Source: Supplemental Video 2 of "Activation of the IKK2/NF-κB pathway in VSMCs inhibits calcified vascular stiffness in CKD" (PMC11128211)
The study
The authors knock out parts of the IKK2/NF-κB pathway in cultured vascular smooth muscle cells and in mice with chronic kidney disease, and test the effects on inflammation, cell death and calcification.

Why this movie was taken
It is one of a pair comparing wild-type and IKK2-knockout mouse vascular smooth muscle cells. Cells were transfected with EGFP-tagged p65, an NF-κB subunit (green shows where p65 is), and imaged live with 1 µg/mL TNF-α on a confocal microscope (40× water objective, 488 nm laser). Single panel. The genotype is uncertain: the supplement lists Video 2 as IKK2 knockout and Video 1 as wild type, but the label in the frames reads "WT +TNFalpha". The methods state one frame every 5 s for 1 h; the file has 476 frames, fewer than that would give, so exact timing is uncertain. No clock or scale bar is visible in the frames supplied.

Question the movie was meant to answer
How is p65 distributed between nucleus and cytosol during TNF-α treatment, and does this change over time?

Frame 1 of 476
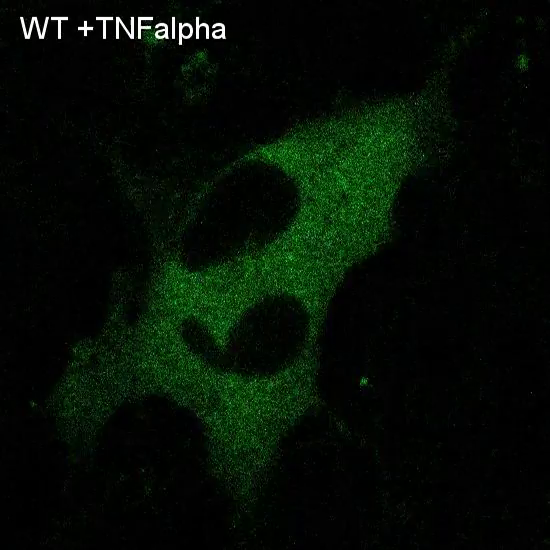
The cell is resting in NF-κB terms: its p65 is held in the cytosol. The EGFP-p65 fills the smooth muscle cell body and spreads thinly into its tapering extensions, but is almost absent from two sharply bounded compartments. The lower one, notched and lobed, and the larger oval one near the cell edge are probably both nuclei, making this a binucleate cell, or two overlapping cells. A vacuole or a gap at the cell edge could also exclude p65, so only later entry of p65 would settle which are nuclei.

In other cells, IκB proteins mask p65's nuclear localisation signal and the complex is continually exported. TNF-α binding to TNFR1 recruits TAK1 and the IKK complex; IKK2 phosphorylates IκBα, which is degraded, freeing p65 to enter through nuclear pores within minutes to tens of minutes. p65 then drives inflammatory and survival genes, including IκBα itself, which can return p65 to the cytosol.

The experiment asks whether TNF-α triggers that move. Wild-type cells should fill their nuclei; loss of IKK2 should blunt this, although IKK1 might partly compensate. Because the genotype is uncertain, the starting state cannot identify it: both would look cytosolic before signalling. Overexpressed p65 may also outnumber endogenous IκB, yet here retention is nearly complete.

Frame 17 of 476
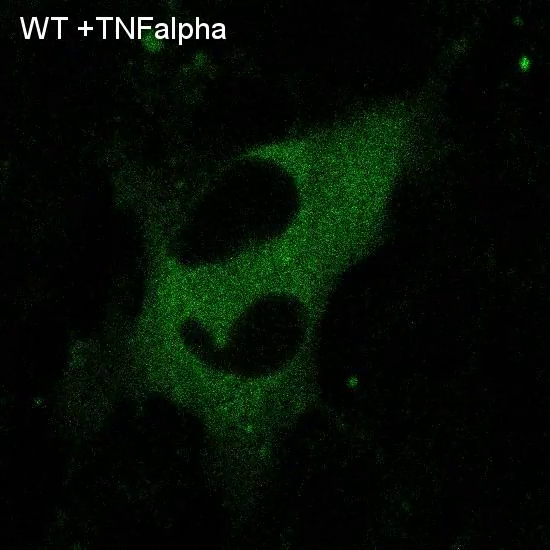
P65 is still held in the cytosol, with no visible move into either presumed nucleus. Both compartments keep sharp borders against the EGFP-p65 around them, so any import remains too small to see or is still balanced by export. At the stated 5 s per frame, only about 80 s have passed. In other cells, IKK activation and IκBα destruction usually take several minutes, so a delay this early is expected in wild-type cells too and says nothing about the genotype.

The lower, lobed compartment contains a faint scatter of signal while the upper oval looks almost empty. That difference was already present at the start, so it is not a response to TNF-α. It slightly favours the lower one as a nucleus with a trace of p65, and keeps open that the upper one is a vacuole or gap. The lower extensions have dimmed and the cell margin has softened, probably through focus drift rather than p65 loss or retraction.

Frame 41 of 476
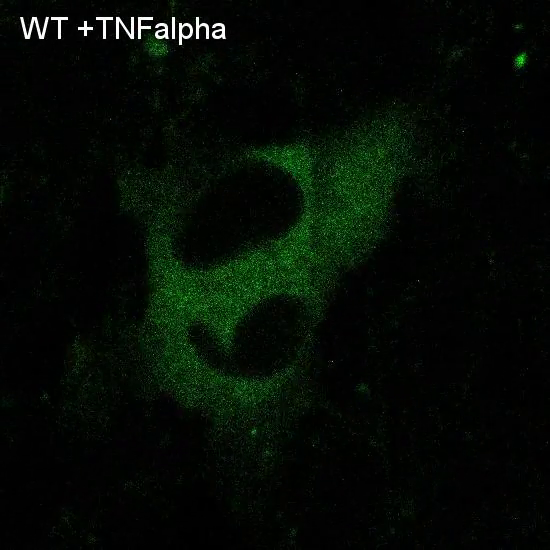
P65 remains cytosolic about 3 min into recording at the stated rate. Neither presumed nucleus has brightened: the upper oval stays nearly empty, and the lower lobed compartment keeps only its earlier faint scatter. The lower one's right border is less distinct because the cytosol beside it has dimmed, not because p65 has visibly entered. In other wild-type cells, IκBα loss is often still incomplete this early, so IKK could already be active without visible import, and the genotype stays open.

The cytosol has changed more than the nuclei. p65 signal fades gradually in the thin extensions and the upper-right arm, while the cytosol around and between the compartments holds up better. A faint dark seam now separates that arm from the rim beside the upper oval. Focus drift toward the thicker cell centre probably explains this, though slight contraction or a boundary between overlapping cells could contribute. Without matching nuclear gain, this is not evidence of translocation.

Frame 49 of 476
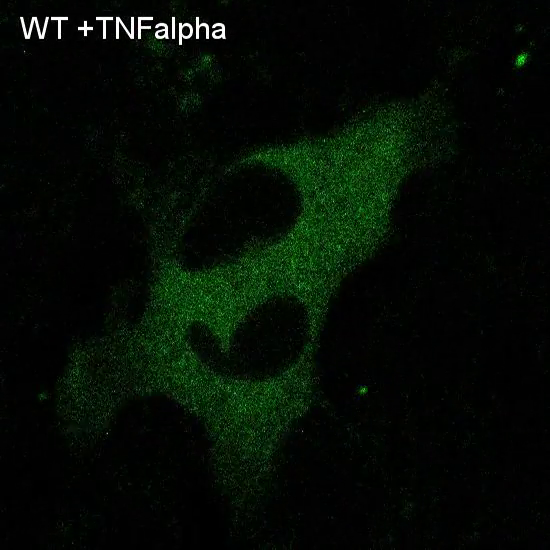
P65 is still retained in the cytosol, and neither presumed nucleus has gained signal about 4 min into recording at the stated rate. Over this interval the thin extensions regain EGFP-p65 together, mostly in the last 15-20 s, while the cytosol left of the upper oval thins. Such rapid, opposite changes at different edges fit a shift of the optical section toward the flatter, probably basal, part of the cell better than new p65 synthesis or spreading of the cell. This supports focus drift over p65 loss or contraction as the cause of the earlier dimming.

The dark seam beside the upper oval has also closed into continuous cytosol, which weakens the idea of a boundary between overlapping cells. The lower compartment is now sharper and, if anything, darker, so some of its earlier haze was probably out-of-focus cytosol, making it weaker evidence for nuclear p65. IκB retention still dominates, and the genotype remains open.

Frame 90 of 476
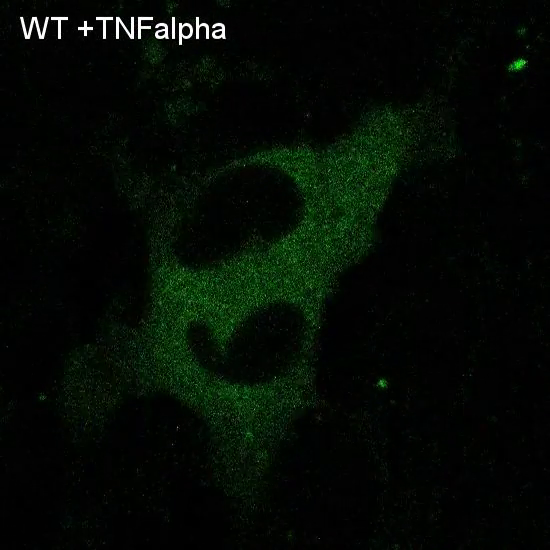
P65 is still held in the cytosol about 7.5 min into recording at the stated rate, or about 11 min if the file spans the full hour. The upper oval stays nearly empty, and the lower compartment's trace of signal fades along with the cytosol, so neither shows clear import. In other cells, TNF-α starts IκBα destruction within about 5 min in fibroblasts (PMC2828475) and within 10-30 min in rat aortic smooth muscle cells (PMC3378567). This cell is therefore still within a normal lag, and the genotype remains open.

The cell itself changes shape modestly. Its upper-right arm narrows by roughly a sixth over the interval as the concave margin draws inward, while the upper compartment gains an indentation on its lower side. Cytoskeletal tension could do both, though a shifting optical section probably contributes. p65-containing cytosol is now easier to see along the upper compartment's outer side, favouring an intracellular nucleus or vacuole over an edge gap.

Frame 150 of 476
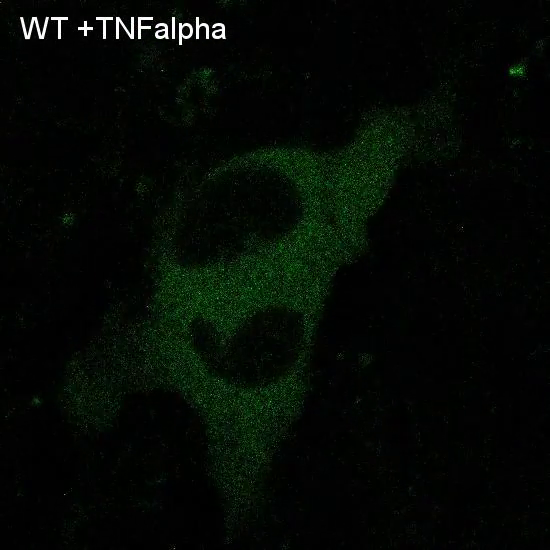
P65 begins to enter the two presumed nuclei. From about 8-11 min into recording at the stated rate (12-16 min if the file spans the full hour), EGFP-p65 rises inside both compartments while the cytosol dims by about a fifth. Nuclear signal climbs from under 3% to about 7% of the cytosolic level by this frame. Bleaching would lower both pools, so a gain against a falling cytosol means p65 has been added. A shift of the optical section accounts for some of it, because the extensions brighten too, but the compartments are clearly brighter than at earlier moments when the extensions looked the same.

The signal spreads through each compartment except for a small darker patch that stays in place. These patches are probably nucleoli, which favours two nuclei filling from within over haze or vacuoles. The likely cause is IKK-driven loss of IκBα, which takes 10-30 min in TNF-α-treated rat aortic smooth muscle cells (PMC3378567). In the companion movie, whose frames read "IKK2 KO", nuclear p65 does not rise over the same frames.

The cell's concave right margin has moved slightly further inward, while the lower extension stays visible, so there is no general retraction.

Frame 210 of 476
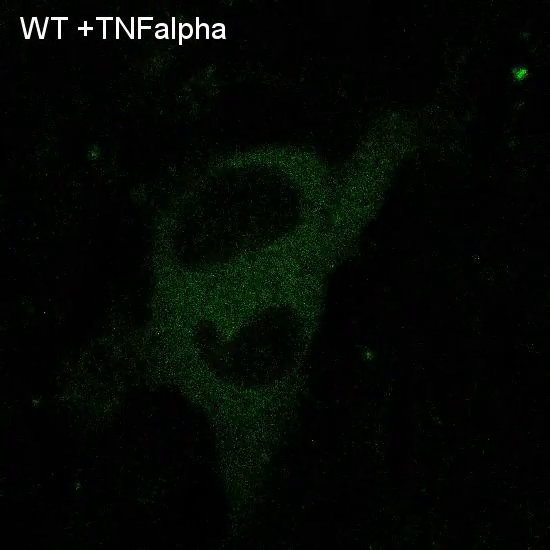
P65 keeps accumulating in both presumed nuclei, reaching about 10-12% of the cytosolic level about 17.5 min into recording at the stated rate (26 min if the file spans the full hour). Most p65 is still cytosolic, so this is partial entry rather than nuclear filling. The nuclear signal surges near the middle of the interval, when the extensions also brighten. It drops back in part when the extensions abruptly fade, so that peak includes out-of-focus cytosol. The gain beneath it is real: with the extensions now as faint as at the start, both compartments remain several times brighter relative to the cytosol.

The small dark patch in each stays put, again as nucleoli would. A small, slow response fits partial IκBα loss, perhaps because the transfected cell carries more p65 or IκBα than its IKK can process. Weak signalling through IKK1 alone is also possible.

The seam beside the upper oval reopens as the extensions fade, suggesting a depth-dependent surface groove over continuous cytosol; overlapping cells remain possible. The upper-right arm has narrowed further, and a thin p65-containing rim surrounds the upper compartment more completely, favouring an intracellular nucleus.

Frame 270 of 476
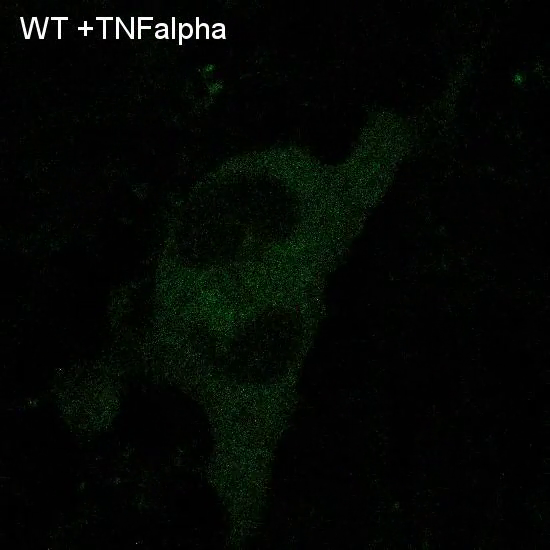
Nuclear p65 climbs further, to about 17% of the cytosolic level in both presumed nuclei, about 22.5 min into recording at the stated rate (34 min if the file spans the full hour). It rises while the cytosol continues to dim, so import still outpaces bleaching. The two nuclei rise in step, as expected if they share one cytosol and one IKK response. Roughly six parts of p65 in the cytosol still face one in the nucleus at equal volume, so IκB probably still holds most of it.

Over the last minute or so the optical section drifts: the lower and left extensions sharpen, a thin upper-right process appears, the seam closes, and a wedge of cytosol indents the underside of the upper nucleus. This inflates the final nuclear signal, and about 14% is a fairer level when the extensions look as they did before the drift.

In other cells, p65 is still accumulating 10-25 min after TNF-α with protein synthesis blocked (PMC2747007), so this timing is ordinary although the extent is small. The companion cell, labelled "IKK2 KO", stays near 4%, which favours a working IKK2 here, in line with the "WT" label.

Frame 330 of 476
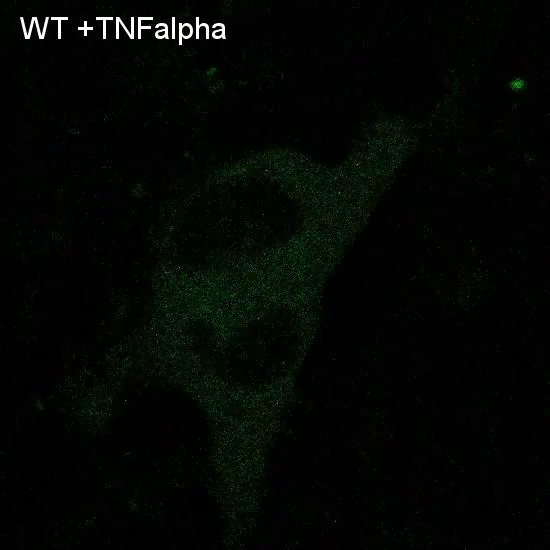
P65 entry levels off. About 27.5 min into recording at the stated rate (42 min if the file spans the full hour), both nuclei still hold about 16% of the cytosolic p65 level. The nuclear and cytosolic signals now fall together, which fits bleaching of two pools in rough balance better than further import or rapid return to the cytosol. The slightly faster nuclear fall early in the interval goes with the optical section moving back and removing some out-of-focus cytosol. At matched focus the ratio holds near 15%.

The lower nucleus regains its small lobe, and the wedge beneath the upper one shrinks but does not disappear, so part of that indentation is probably a real fold. The dark nucleolus-like patches persist in both.

A steady nuclear share needs ongoing import to match export. In TNF-α-treated rat aortic smooth muscle cells, IκBα is resynthesised at about 40-60 min (PMC3378567), so feedback may only be starting. The plateau is well above the companion "IKK2 KO" cell, again favouring the "WT" label, although one cell of each cannot settle the genotype.

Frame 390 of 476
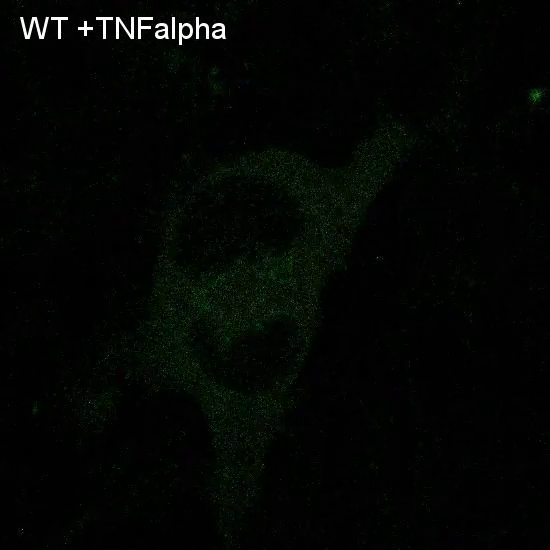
The nuclear share of p65 holds steady at about 14-16% of the cytosolic level about 32.5 min into recording at the stated rate (49 min if the file spans the full hour). Cytosol and nuclei dim together, especially with the thin extensions, so bleaching with some focus change explains the fall. There is neither a second wave of entry nor a clear return to the cytosol. IκB probably still holds most p65 while a minority shuttles through the nuclei.

The upper nucleus keeps a thin cytosolic rim around its outer side. In several frames the lower nucleus's small lobe joins the main part, forming a crescent around cytosol that faces the cell centre. This fits one indented nucleus, with the join shifting in and out of the optical section rather than the nucleus remodelling.

The sustained but small response still favours a working IKK2. A knockout with residual IKK1 signalling cannot be excluded, since fibroblasts lacking IKK2 still degrade some IκBα at 30 min (PMC2828475).

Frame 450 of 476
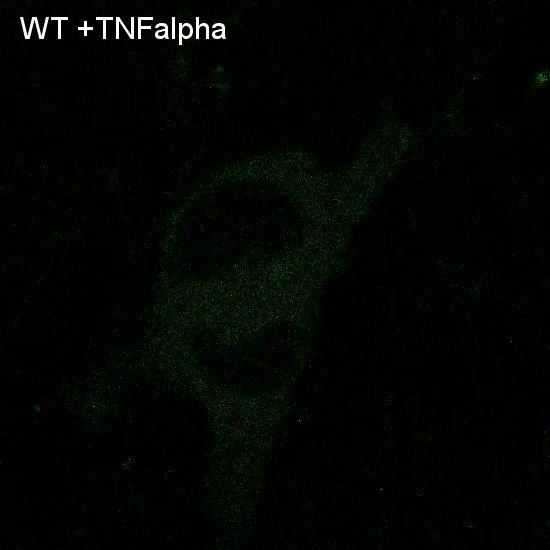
Nuclear p65 persists at a low level, about 12-14% of the cytosolic level, about 37 min into recording at the stated rate (nearer 57 min if the file spans the full hour). The ratio eases down slightly, which could be the first net return to the cytosol as new IκBα is made. However, the change is small against the dim signal and focus shifts, so a continued plateau is as likely. No late wave of entry occurs, and most p65 remains cytosolic.

The upper nucleus's underside gradually smooths as its indentation fades, while a thin rim of p65-containing cytosol stays visible along its outer side. The lower nucleus remains a crescent around the central cytosol, supporting a single indented nucleus. The upper-right arm stays narrow. The cell keeps its extensions and shows no obvious rounding or blebbing, so there is no visible sign of TNF-α-induced death, as expected if NF-κB survival signalling is working, though an hour is too short to judge.

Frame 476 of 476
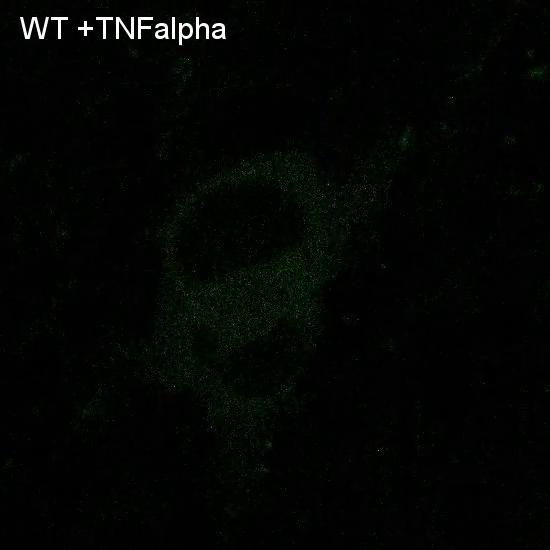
P65 ends the recording mainly in the cytosol, but with more in the nuclei than at the start. After about 40 min at the stated rate, or 60 min if the file spans the full hour, both nuclei hold about 11-13% of the cytosolic level, compared with 3% or less at the beginning. The response was therefore slow and partial: entry, then a plateau, with at most a slight decline. A full IκBα-driven return was not reached. The even filling and the fixed dark patches make it likely that both compartments are nuclei, without a DNA stain to prove it.

The lower extension and upper-right arm fade over the last minute or so, while the cytosol between the nuclei and the upper one's rim hold up better. This fits an optical section moving away from the thin extensions, on top of bleaching, rather than retraction; it also contributes to the slight final drop in nuclear signal.

IκB probably kept masking most p65 throughout. The partial entry, absent from the companion cell labelled "IKK2 KO", fits the "WT" label better than lost IKK2, but one cell of each cannot prove it.

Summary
In resting cells, IκB masks p65 and keeps it in the cytosol. TNF-α normally activates IKK2, which marks IκBα for destruction and lets p65 enter the nucleus; newly made IκBα later returns it. Here the visible cell responds slowly and only in part. At frame 1, EGFP-p65 filled the cytosol and was nearly absent from two presumed nuclei (3% or less of the cytosolic level once the background is removed, against a little over 4% in the companion cell). They stayed that way through frame 90 (7.5 min at the stated 5 s per frame, 11 min if the file spans the full hour). From about frames 100-130 nuclear p65 rose while the cytosol dimmed, reaching about 7% at frame 150, 10-12% at frame 210 and 17% at frame 270. It then held near 15% and ended at 11-13%. Focus shifts exaggerated brief peaks around frames 176 and 270 and probably some of the final drop, but the rise remains at matched focus. Most of the cytosolic loss is bleaching, since far less p65 appeared in the nuclei than left the cytosol. The upper-right arm narrowed to about half its width, but the cell did not visibly round up or bleb.

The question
P65 was cytosolic at the start and stayed mainly cytosolic, but its distribution did change: a small share moved into both nuclei and remained there, with no clear return. The nuclei never became brighter than the cytosol, so the eye easily misses this as everything dims. Bleaching cannot explain it, because the nuclei brightened while the cytosol fell. Nucleolus-like dark patches that stay in place argue against out-of-focus haze, although haze adds to it.

The supplement lists this file as IKK2 knockout, but its frames read "WT". The companion file is listed as wild type, but its frames read "IKK2 KO", so the list or the labels appear to be swapped. In the companion, nuclear p65 stays at about 3-5% throughout. A response here and none there fits the labels in the frames. One cell of each cannot prove it. Residual IKK1 signalling could also give weak entry, since fibroblasts lacking IKK2 still lose a little IκBα (PMC2828475). The time of TNF-α addition is not visible.

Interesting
First, the cell probably has two nuclei, one crescent-like. They take up p65 in step, and each keeps a dark, nucleolus-like patch, so they seem to share one cytosol and one IKK response. I am fairly confident. Failed division or ageing in culture could explain it. A DNA dye, a nucleolar marker and a z-stack would tell.

Second, the response is small for a wild-type cell. p65 can drive IκBα expression, so transfected cells may build extra IκBα and release only a fraction of p65. The small entry is clear; this cause is a guess. Cells overexpressing IκBα in another system still respond to TNF-α (PMC10203502). Compare IκBα levels and nuclear entry with EGFP-p65 brightness cell by cell, tag endogenous p65, and block export with leptomycin B.

Third, the upper-right arm narrowed steadily to roughly half its width by frame 210 and stayed narrow when the extensions came back into focus at frame 270. This suggests a real local retraction, perhaps a contractile or adhesion response, with moderate confidence. Whether TNF-α causes it is unknown. Image a membrane marker in z-stacks, with and without TNF-α or a ROCK inhibitor.

